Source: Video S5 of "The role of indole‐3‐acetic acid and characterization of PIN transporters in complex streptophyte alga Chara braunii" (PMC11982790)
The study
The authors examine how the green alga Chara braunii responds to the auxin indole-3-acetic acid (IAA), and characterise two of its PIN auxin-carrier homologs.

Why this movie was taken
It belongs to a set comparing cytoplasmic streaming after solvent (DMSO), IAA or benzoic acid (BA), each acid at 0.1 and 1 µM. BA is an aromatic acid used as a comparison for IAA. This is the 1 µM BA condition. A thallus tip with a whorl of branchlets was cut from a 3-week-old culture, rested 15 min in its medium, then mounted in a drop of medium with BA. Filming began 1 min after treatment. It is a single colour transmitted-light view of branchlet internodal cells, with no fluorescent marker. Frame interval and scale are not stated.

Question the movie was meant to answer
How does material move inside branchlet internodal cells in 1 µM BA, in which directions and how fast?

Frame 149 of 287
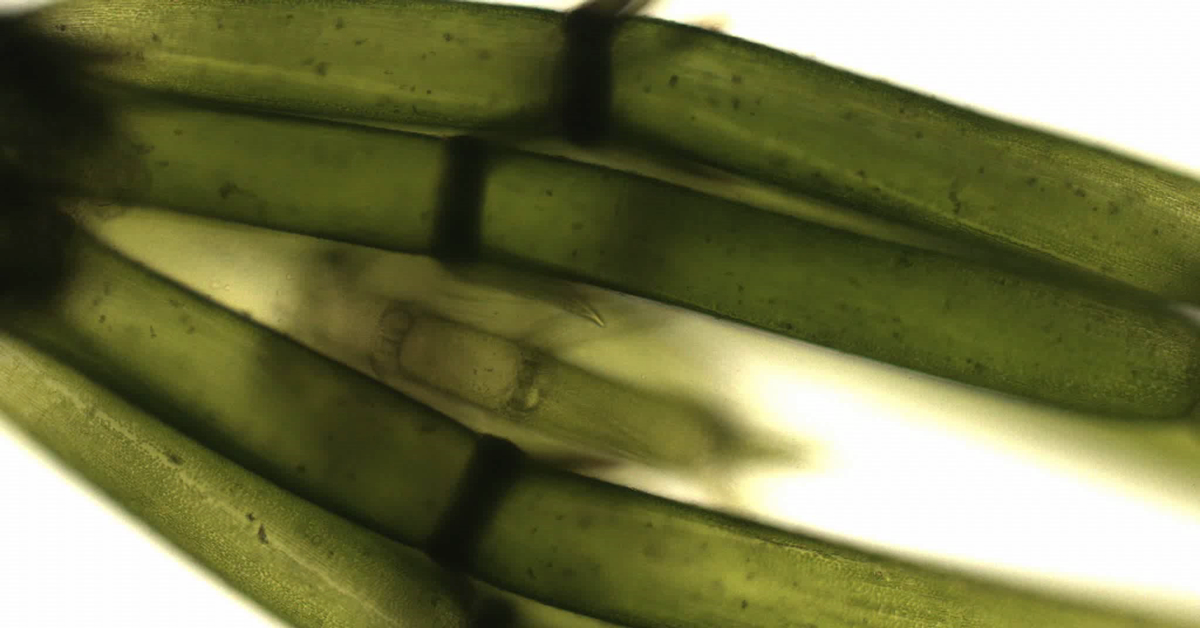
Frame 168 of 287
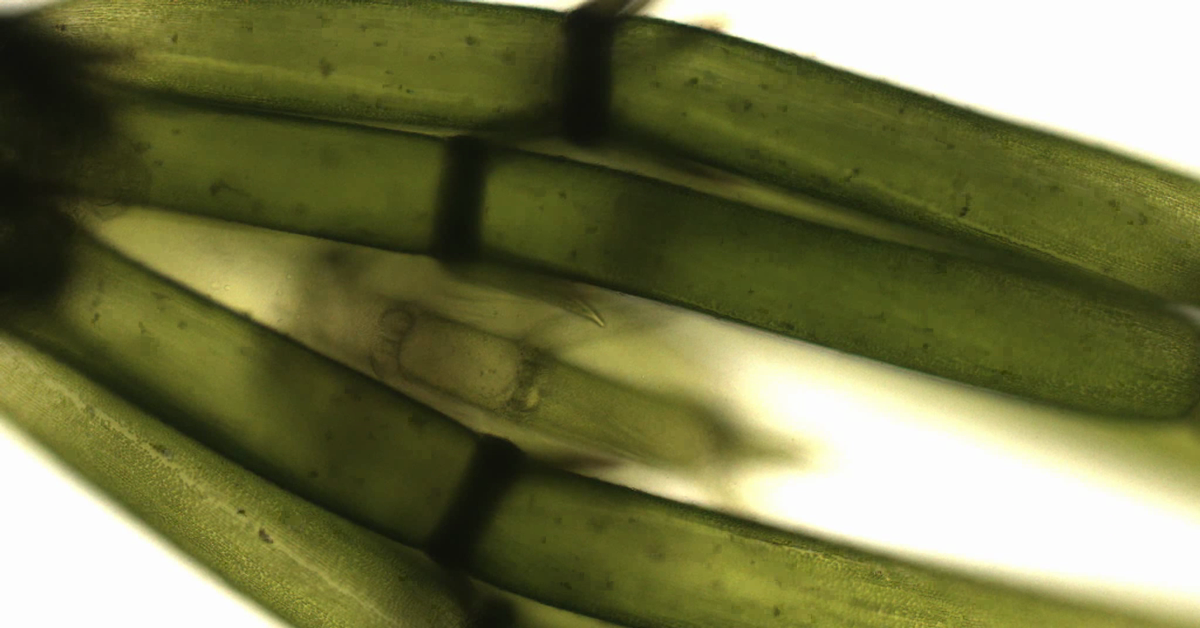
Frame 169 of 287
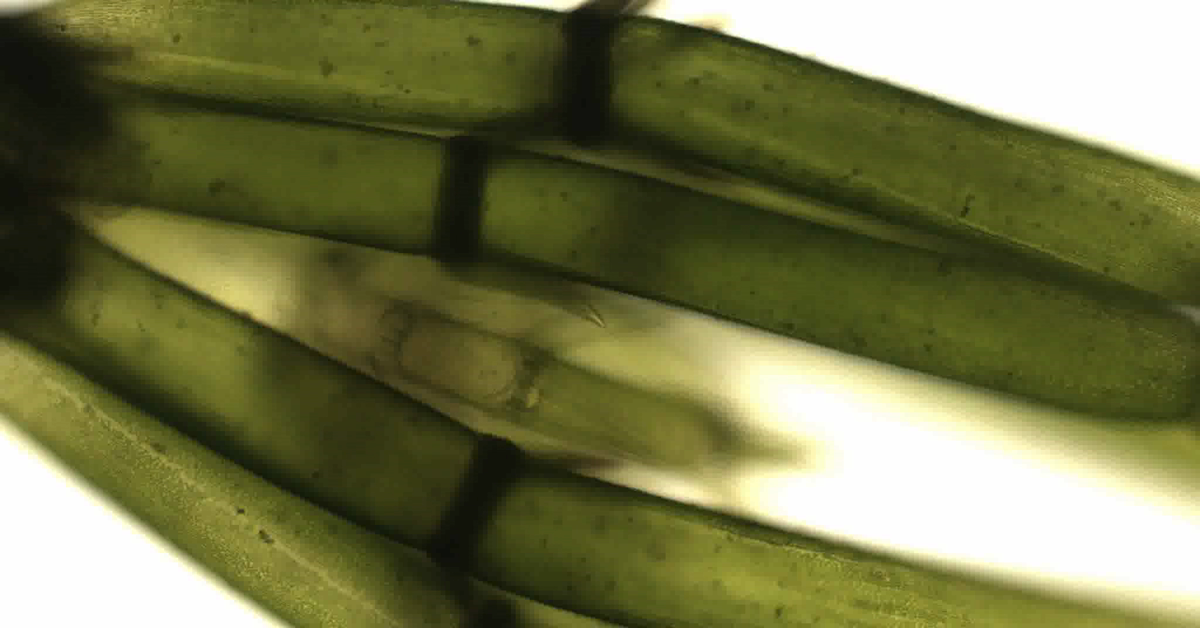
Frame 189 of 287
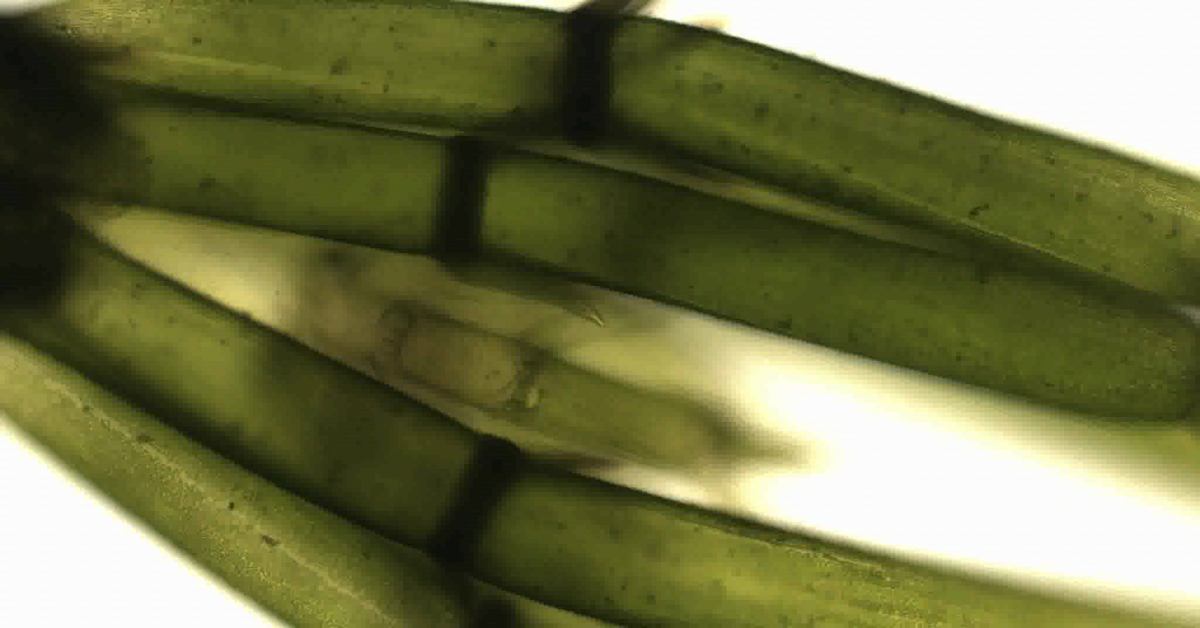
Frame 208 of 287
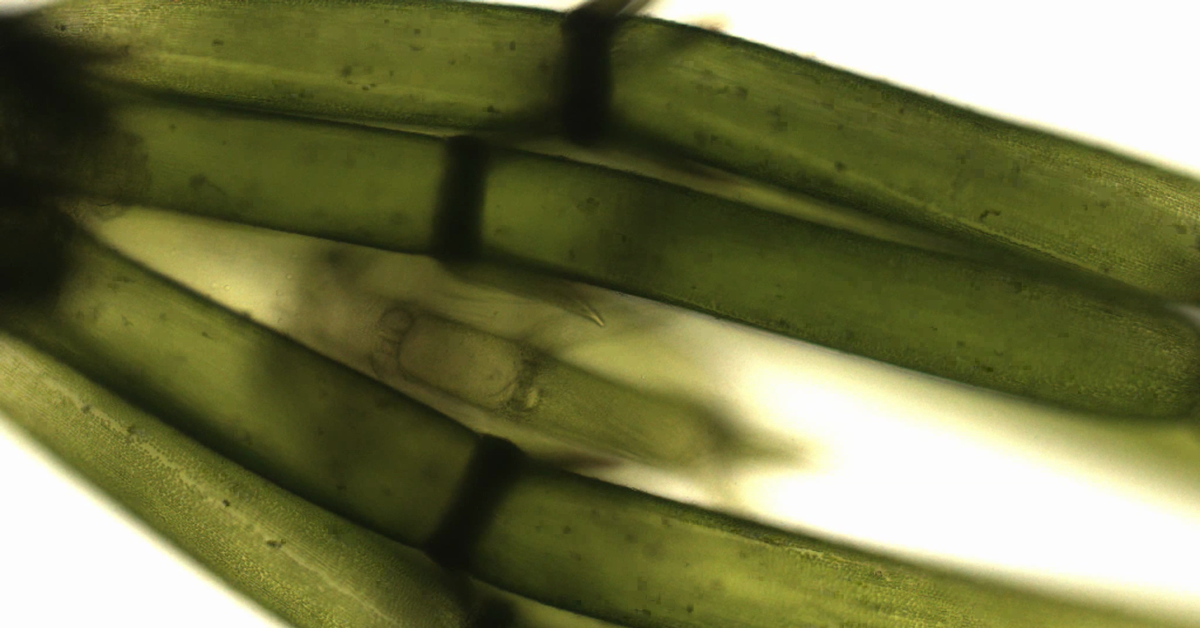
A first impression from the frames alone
Two bodies moving apart along the neutral line both slow toward a standstill, as if the line captures material. Seen in frames: the small fragment's stemward advance shrinks smoothly. Its rate after about frame 237 is roughly a third of its rate over 148-188. The rear clump's outward drift also fades and is almost nil after about 254. Free inclusions in this cell's flank lanes show no comparable slowdown in the notes, so a general motor slowdown is unlikely. Inference: each body may be drifting sideways toward the zero-velocity line from opposite sides, or becoming attached to cortex exposed in the stripe. Earlier notes recorded divergence but not that both motions die away. A neutral line that accumulates aggregates would be a storage or sorting zone, not just a boundary.

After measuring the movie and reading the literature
Clumps stall where opposing cell streams cancel
In a giant algal cell, dark clumps slow down as they drift sideways onto the line between two opposite streams, but most keep tumbling there and some cross over and reverse, so lasting capture is not shown.

In a Chara internodal cell, cytoplasm runs up one side and down the other, and a chloroplast-free stripe marks where the streams meet. The first reader saw two dark bodies on the stripe move apart and slow almost to rest, and suggested capture.

First, what could not be tested: no movie blocks the motors, none is long enough to show whether bodies stay, and I could not map the flow independently. Cause is therefore inferred.

The slowing is real in 2 of 2 named bodies. The fragment falls from 0.55 to 0.16 px/frame; the rear clump first speeds up to 0.34, then falls to 0.05. The stage does not drift and late flank inclusions still move at about 2 px/frame.

In this cell all 4 of 4 tracked stripe bodies slow as they near the line, and all 4 turn with the local shear. One stops near frame 205 and then goes the other way as it crosses. It and the 'stopping' fragment keep turning throughout, which bodies fixed to the cortex would not do.

Across 17 near-line bodies in 4 cells of three movies, speed varies with distance in the expected direction in 16, but strongly in only 9. All 11 that turn steadily do so in the expected sense, and that sense flips with flow direction. The DMSO control shows two bodies leaving from near rest and one reversing, so the behaviour does not need BA or IAA. The 0.1 µM IAA movie could not be tested.

Several results count against a tidy story. One body slows without approaching. One hardly moves or turns all movie and may be attached. Shear inferred from turning is clearly lower than the measured gradient in 5 of 17. The fragment's approach vanishes if the jagged local stripe is used. The largest body still moves at 0.79 px/frame close to the line, and in DMSO the zero-speed zone is off the visible line. More bodies approach (5) than leave (3), too few to exclude weak focusing.

So the sideways-approach half of the reader's inference is supported; capture, storage or sorting is not. The source paper uses these movies only for treatment-wide speeds. The nearest paper opened already describes passive, rotating and sometimes anchored chloroplasts at the neutral line (PMC12086157). What is left is a small addition: single bodies slowing, tumbling on, and occasionally changing streams.

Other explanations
Attachment to the stripe cortex: for, one of 17 bodies (s006) is nearly still and non-turning, B turns little in its last 30 frames, and PMC12086157 describes anchored chloroplasts there. Against for C and D: both keep turning, and D restarts the other way. About 7% for the named pair; B alone cannot be excluded.
Net capture or focusing into a storage or sorting zone: for, among the 17, 5 end more than 1.2 px nearer the line and 3 farther; about 10 end slower and 4 faster. Against: clear crossings, 3 departures plus two fast leavers in s006, and in DMSO two of three bodies that begin or pass at near-zero speed leave and speed up, the third reverses. Five to three cannot decide it; about 10%. Need: long filming with arrivals and departures counted.
General slowing: against, late flank speed about 2 px/frame. About 1%.
Compression or timing artefact: against, straight flank lines in the same frames. About 2%.
Active actin-ring rotation (known for Chara chloroplasts): not excluded as a contribution; alone it does not predict a turning sense that follows the streams.

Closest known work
PMC12086157 (opened), nearest: Chara endoplasmic chloroplasts shown at the neutral line, carried passively, often actively rotating, sometimes anchored there; the line is a preferred resettlement site in irradiated windows. Same: bodies lingering and turning at the line. Different: no speed against distance, and no crossing with reversal of single bodies, in the passages read.
PMC4958633 (opened): describes the chloroplast-free indifferent zone between streams; no body tracking in the passages read.
PMC4690613 (opened): velocity gradient and mixing in Nitella; the passages read do not treat this zone.
Left as new: only the per-body record of slowing, continued tumbling and occasional crossing in intact branchlet cells.

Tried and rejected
Local stripe trace as the zero line: jumps about 4 px near s=215 and hides C's approach; both versions reported. Block flow correlation: dominated by static chloroplasts and the bodies. Slant-stack flank speeds: good in some lanes only. Turning of near-round bodies (axis ratio below about 1.3) is noisy, so a steady-turning subset is given. DMSO lower cell: no usable slow track near the line. Withdrawn from my first version: that bodies in the 0.1 µM BA movie leave as readily as they arrive, and that tumbling matches shear in general.

